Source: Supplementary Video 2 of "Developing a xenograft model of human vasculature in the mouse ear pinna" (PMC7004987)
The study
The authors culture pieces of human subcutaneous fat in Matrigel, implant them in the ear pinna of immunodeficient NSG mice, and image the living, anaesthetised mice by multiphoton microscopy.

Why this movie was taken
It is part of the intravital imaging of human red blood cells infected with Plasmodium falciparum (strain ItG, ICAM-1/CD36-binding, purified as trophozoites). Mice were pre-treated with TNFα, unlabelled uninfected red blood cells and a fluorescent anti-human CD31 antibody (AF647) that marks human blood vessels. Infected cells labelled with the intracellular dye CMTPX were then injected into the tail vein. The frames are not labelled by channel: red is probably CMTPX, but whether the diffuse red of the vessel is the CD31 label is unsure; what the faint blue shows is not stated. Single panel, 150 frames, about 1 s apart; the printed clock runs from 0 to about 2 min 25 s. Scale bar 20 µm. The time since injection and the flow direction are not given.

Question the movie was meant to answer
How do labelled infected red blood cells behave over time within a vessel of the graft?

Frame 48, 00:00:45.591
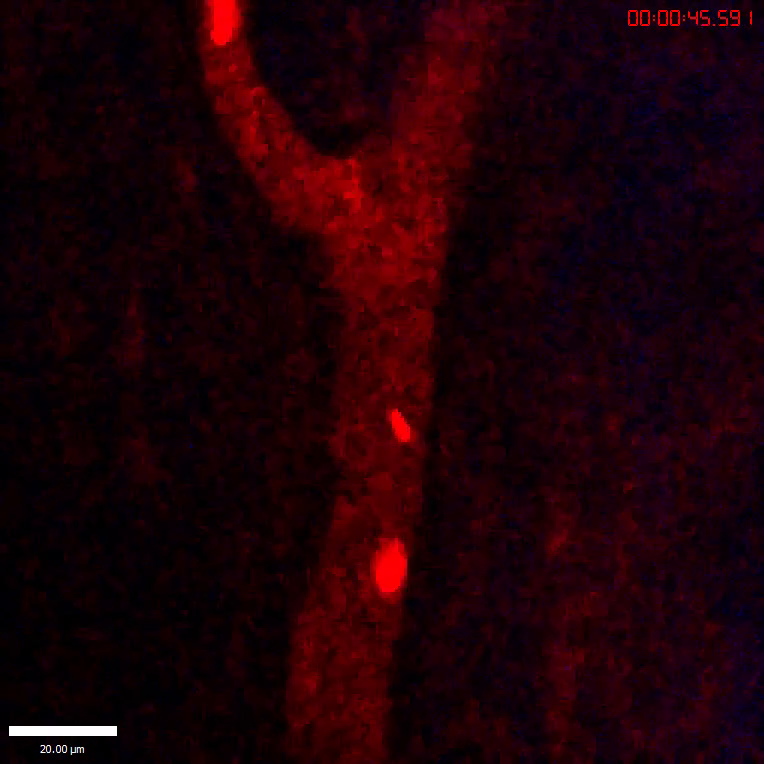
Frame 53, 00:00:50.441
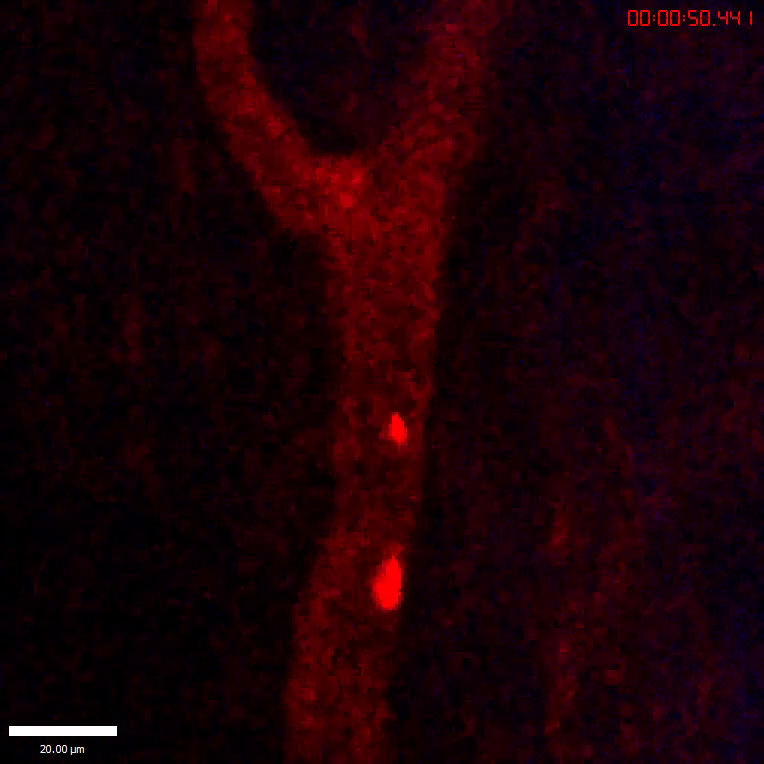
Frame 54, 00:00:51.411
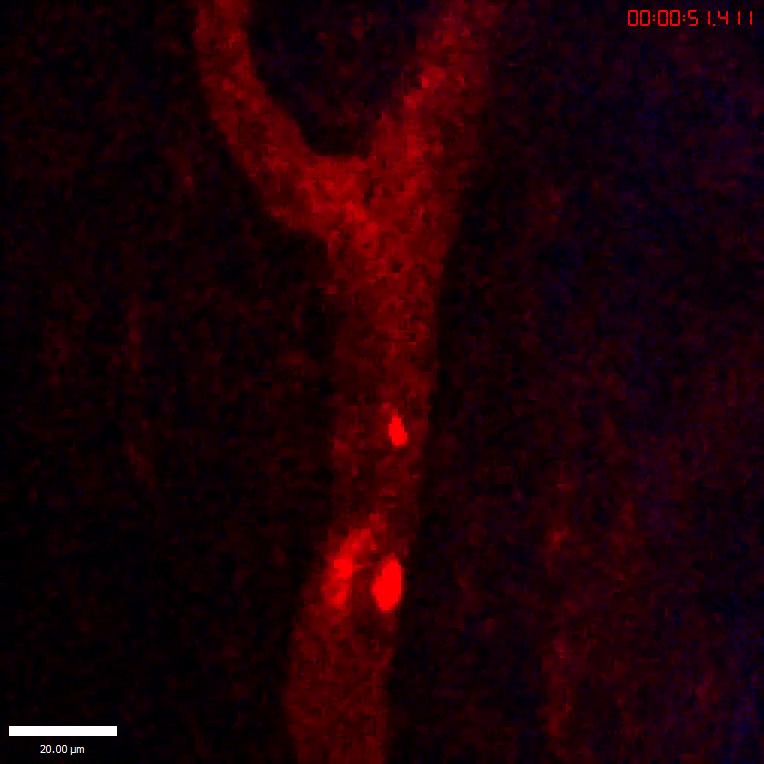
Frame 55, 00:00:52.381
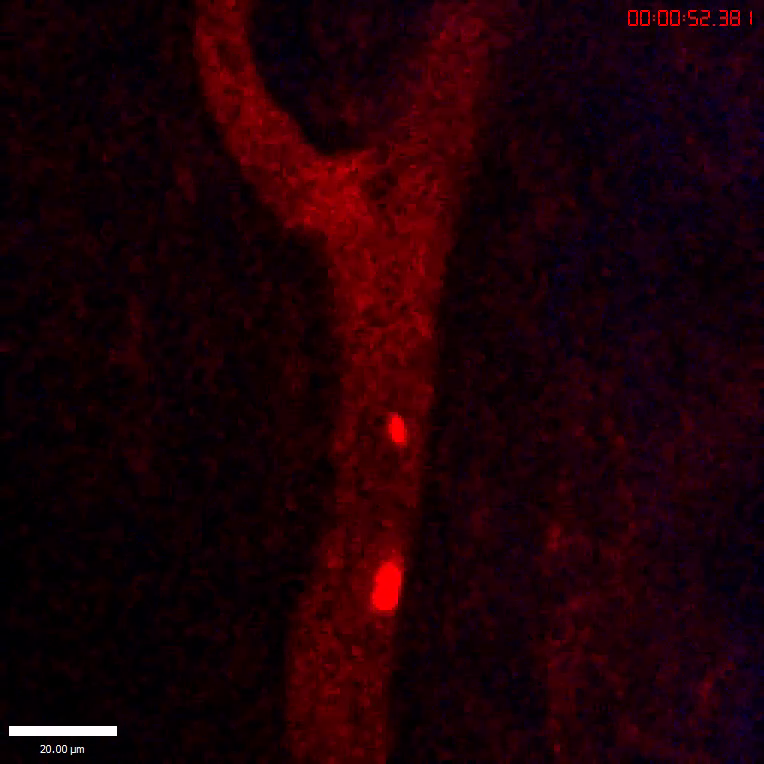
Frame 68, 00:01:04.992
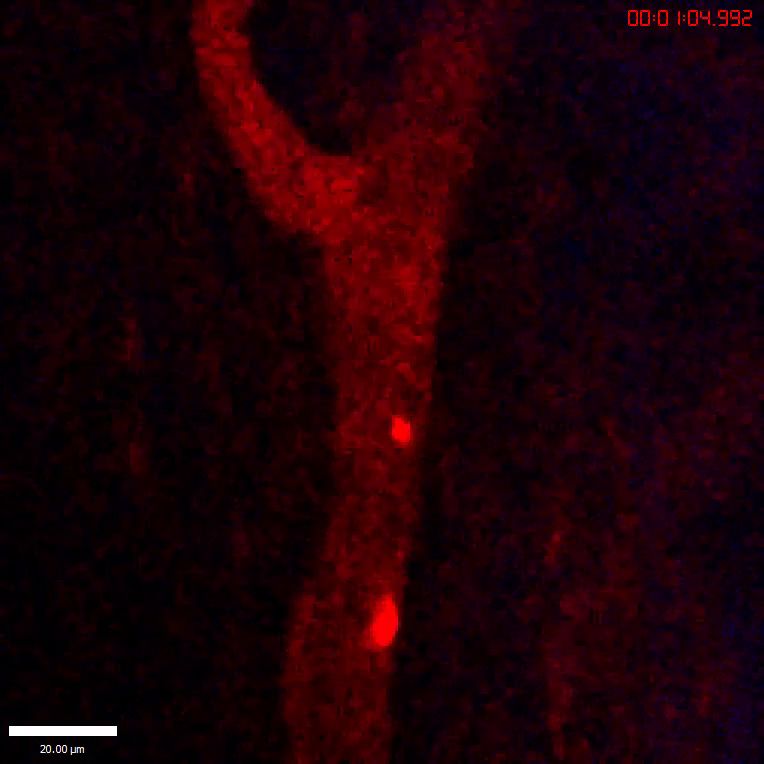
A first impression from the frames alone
Two successive bodies are captured at the same spot on the wall. Seen: the larger body is first seen at this spot at frame 48, then slides off it. A second body is captured there about 26 s later, with its centre within about 1 µm of the first position in projection, and holds to the end. No lasting capture is seen on the opposite side of the trunk. Inference: this may be a small adhesive hotspot, such as ICAM-1 or CD36 clustered on one endothelial cell or junction, a local low-shear pocket, or material left by the first body. With two events, chance or capture against the displaced first body is possible.

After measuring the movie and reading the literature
Two infected cells stick at one wall spot
In one human vessel grafted into a mouse ear, a second presumed malaria-infected red cell stopped where the first had been seen 26 seconds earlier, but the first was still only one cell length away, so the film cannot tell a sticky or uneven wall spot from cells stopping against each other or chance.

The cause of this event cannot be tested here: there is no receptor stain, flow map or depth stack, and there is one site with two captures.

Infected red cells sequester by binding the vessel wall. The question is whether they bind anywhere or at favoured points. The event itself is real. A labelled body (A) appears on the right trunk wall at frame 48, and a second (B) at frame 75 with its first-seen centre about 0.3 µm away. Motion along the vessel is near zero and no frames are duplicated. B stays to the end.

The description needs three corrections. A was at that point for one frame; its rest, frames 50-58, was 3-3.5 µm downstream. A had not gone when B came: it lay one cell length downstream, 1.3 µm from B in frame 75 and touching in frame 76. A then crept to about 13 µm, sprang back against B at frames 83-84, and was lost only at frame 116. The recoil suggests a tether or a flow change; neither was measured.

A newcomer stopping against A would come to rest near A's first position anyway. Two other arrests look like contact: frame 122 here and frame 112 of Video 3. But only 3 of 7 counted arrests were beside an attached body, so I give contact-assisted capture about 40%, not more.

A fixed wall site gets about 30%. The wall lane had a bright step near B's later tip before anything stopped. Tested for uniqueness, this wall has three recurring rising steps, two just upstream of arrest spots. That is suggestive, post hoc, and could be depth. Against it, Video 1 vacated two resting positions and neither was refilled, so refilling is 1 of 3, and three labelled bodies passed while A's first position was unoccupied.

Chance gets about 28%: on a single fed wall, some pair among four arrests lies within 1 µm in 12% of random draws.

The paper uses this movie for adherence and occlusion. Its Fig. 4b keeps one arrow number near this spot at three times, although tracking shows A, then A with B, then B; repeat capture is not discussed. The nearest paper I opened shows infected-cell clusters extending under flow in engineered vessels. What is left as new is one site, in one living graft vessel, retaken and kept by a second cell. Longer, faster recordings with an ICAM-1 map of the same wall would decide it.

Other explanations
1. Fixed wall site (adhesive patch or ledge), about 30%. For: tips match within about 0.6 µm; B holds alone from frame 116; before any arrest the wall lane brightens near B's later tip in both halves of frames 1-40. Uniqueness test, run now: rising steps seen in both halves on that wall lie at y about 360, 410 and 527; the last two are just upstream of the two arrest spots, the first is not (2 of 3); no rising step recurs on the opposite wall. Against: the step is therefore not unique, other steps up to 50 grey levels occur in one half (unstable edge), it may be depth or focus, and it was found post hoc; A stayed at the point one frame; 1 of 3 vacated positions in three movies was refilled.

2. Chance along one fed wall, about 28%. Uniform placement on a 97 µm wall gives 4% for the third arrest within 1 µm of either earlier one, 14% within 3.6 µm, 12% for any of six pairs within 1 µm; about half with two walls. Bodies entering from the right branch travel in that lane (frames 105, 120).

3. Material or tether left by A, about 2%. Recoil at frames 83-84 suits a tether or a flow change; no residue is visible in the frames 61-74 median.

4. Artefact (splice, drift, duplicates), under 1%.

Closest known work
Nearest, opened in passages: PMC6538777. P. falciparum-infected cells in engineered 3D human brain microvessels show a concentrated binding pattern that starts with a few cells and extends over time, filmed in a low-shear region. Same: later cells stop beside earlier ones under flow. Left as new: a living graft vessel, ItG line, and one site refilled within about 1 µm and kept after the first cell left (1 event).

PMC9827561 (opened, passages): uneven endothelial ICAM-1 sets neutrophil transmigration hotspots; adhesion sites tested against random spots. Same idea, other cell type.

PMC3561179 (opened, passages): P. berghei-infected cells accumulate in low-flow areas of mouse placenta; regional, not one spot.

PMC10378177 (abstract only): ICAM-1 hot spots for neutrophils near macrophages, intravital.

PMC7066226 (abstract only): stationary versus rolling binding by receptor.

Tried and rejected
- Drift, splice, duplicates: rejected.
- Identity swap of A and B: unlikely; the upper body keeps y about 567 before, between and after the merged periods, the lower vanishes at frame 116. Not excluded while merged.
- Pocket in the wall: no concavity able to hold a 10 µm body; only an edge bow up to 0.7 µm and a bright step.
- Step as a unique marker: not supported; 3 recurring rising steps on that wall, 2 near arrests.
- Refilling as a general pattern: 1 of 3 vacated positions.
- Clustering test: four arrests cannot separate a favoured site from random placement on one wall.
- Dark ring above the small body, present before it arrived: unlabelled cell or fold, not settled.

